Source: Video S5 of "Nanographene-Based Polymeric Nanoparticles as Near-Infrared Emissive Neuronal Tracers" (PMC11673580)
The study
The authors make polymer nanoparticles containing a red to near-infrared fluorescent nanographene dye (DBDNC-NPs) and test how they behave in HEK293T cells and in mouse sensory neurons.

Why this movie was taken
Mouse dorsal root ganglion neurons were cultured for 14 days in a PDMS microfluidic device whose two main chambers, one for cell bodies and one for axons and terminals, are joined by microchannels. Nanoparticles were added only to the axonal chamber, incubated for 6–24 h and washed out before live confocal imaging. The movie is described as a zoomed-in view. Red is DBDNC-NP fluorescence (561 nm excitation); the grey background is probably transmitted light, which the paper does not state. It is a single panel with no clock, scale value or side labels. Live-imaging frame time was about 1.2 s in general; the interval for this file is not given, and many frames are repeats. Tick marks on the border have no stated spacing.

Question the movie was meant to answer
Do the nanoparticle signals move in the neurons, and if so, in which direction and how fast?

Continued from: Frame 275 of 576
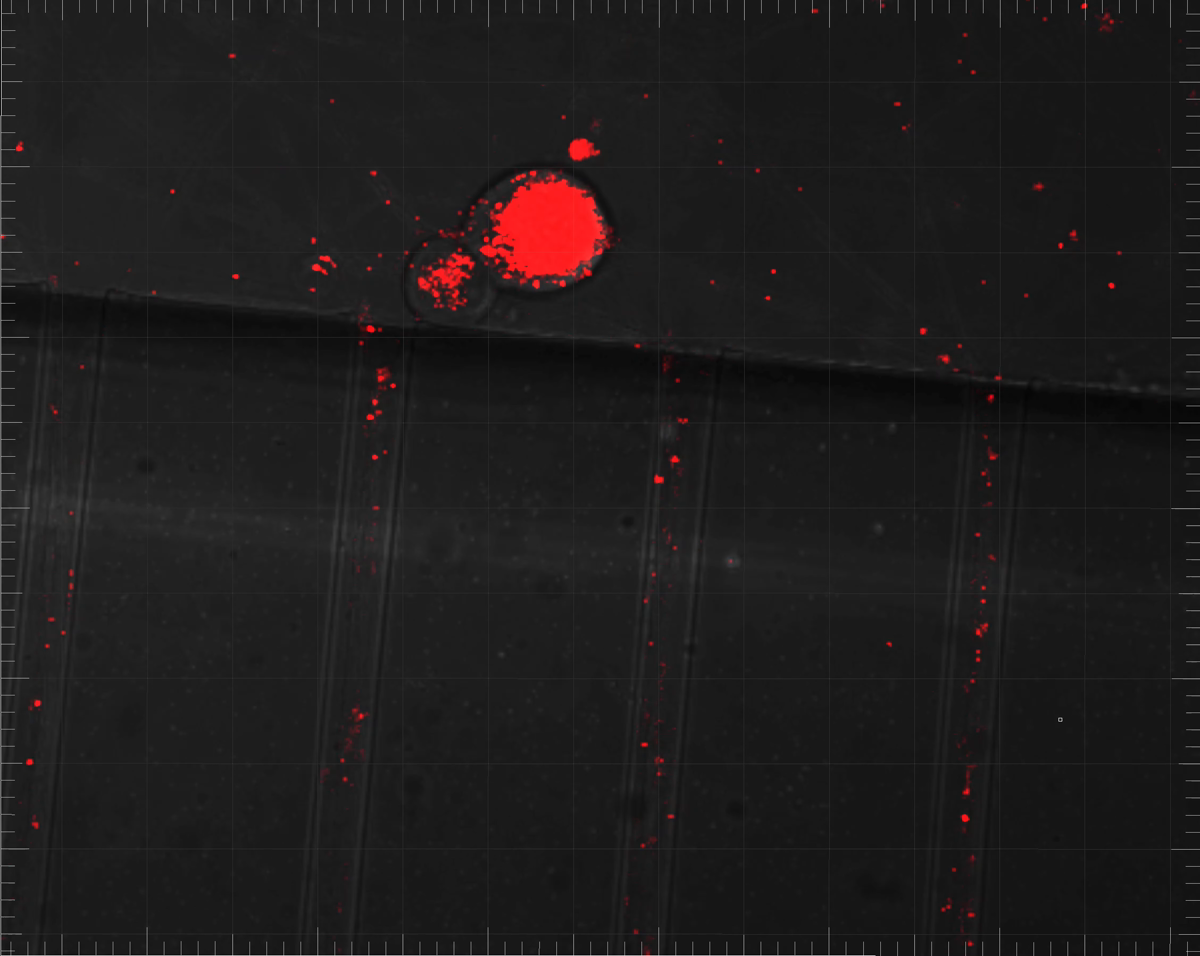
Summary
Sensory axons carry nanoparticles taken up at their far ends inside membrane compartments. In neurons generally, dynein hauls such endosomes toward the soma, where many join lysosomes. Here, puncta line axons in four channels and crowd a large rounded cell, probably a soma, from the start, so most loading preceded recording. No clock is shown; resets at frames 26, 98, 170 and 242 reveal a 72-frame loop holding about 30 distinct exposures, so all times are frame numbers and later cycles are not independent evidence.

Within each cycle, faint compartments dwindle everywhere (frames 26–80, 98–133, 170–225), most simply through bleaching. Bright ones stay parked: the cluster inside the channel nearest the somata and the bright pair next door hold from frame 170 through 241 to the reset. A minority make runs that can be followed, some toward the cell-body side, some axonward and one reversing. The soma's visible store shrinks by about a sixth per cycle, showing no measurable delivery, although saturation could hide small gains.

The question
Yes, the signals move, and some directions can be read. Two puncta in turn run from the farthest channel's mouth into the cell-body chamber, slow and park side by side (frames 77–93); a punctum in the next channel steps mouthward by about a quarter of a soma width (frames 26–61). Both are the probable retrograde direction. Against this, a string in the opposite outermost channel drifts axonward, its deep end by about two-fifths of a soma width per cycle (frames 26–97), as slow anterograde cargo or a sliding axon. A bright compartment in the chamber runs about a soma width and reverses repeatedly (frames 26–50). These few runs cannot establish an overall bias.

Speed is not measurable without scale and interval. For a soma of 20–40 µm, the longest step beyond the farthest channel is 6–12 µm; at the 1.9 µm per second typical of retrograde endosomes in similar cultures [PMC4674899], it would need about 3–6 s, so exposures here may be wider apart than 1.2 s. The punctum replaced by another closer to the mouth at frame 86 (replayed at 158) is weaker evidence, as two organelles are likelier. Loaded cells beyond the channels fit earlier retrograde transport, but leakage or uptake of released material could contribute.

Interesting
First, bright compartments park in axons, including just inside a channel mouth near the somata (frames 1, 80, 133, 170, 275). They could be tethered lysosomes or degradative stations. Illumination itself is another possibility: in sensory axons, endosomes carrying another fluorescent polymer nanoparticle stalled within seconds under laser light [PMC4674899]. I am confident of the parking but not of its cause. LAMP1 and pH labelling, a series of lower laser doses, and tracking after perturbing microtubules or actin would test this.

Second, the touching cells hold very different loads (frame 170): the large one is packed, the smaller one holds separate puncta. The smaller may be a neuron with fewer axons in the far chamber, or a glial cell receiving released cargo. The difference is clear, its cause speculative. Neuronal and glial markers, a second axonal tracer and dynein inhibition would distinguish these.

Third, one of the brightest compartments in the chamber reverses again and again along a straight process (frames 26–50). It probably carries opposing motors, though a loosely attached particle is possible; confidence in the reversals is high, in their cause moderate. Faster imaging with a membrane dye, and dynein or kinesin inhibition, would show whether it is an organelle inside the neurite and which motors drive it.

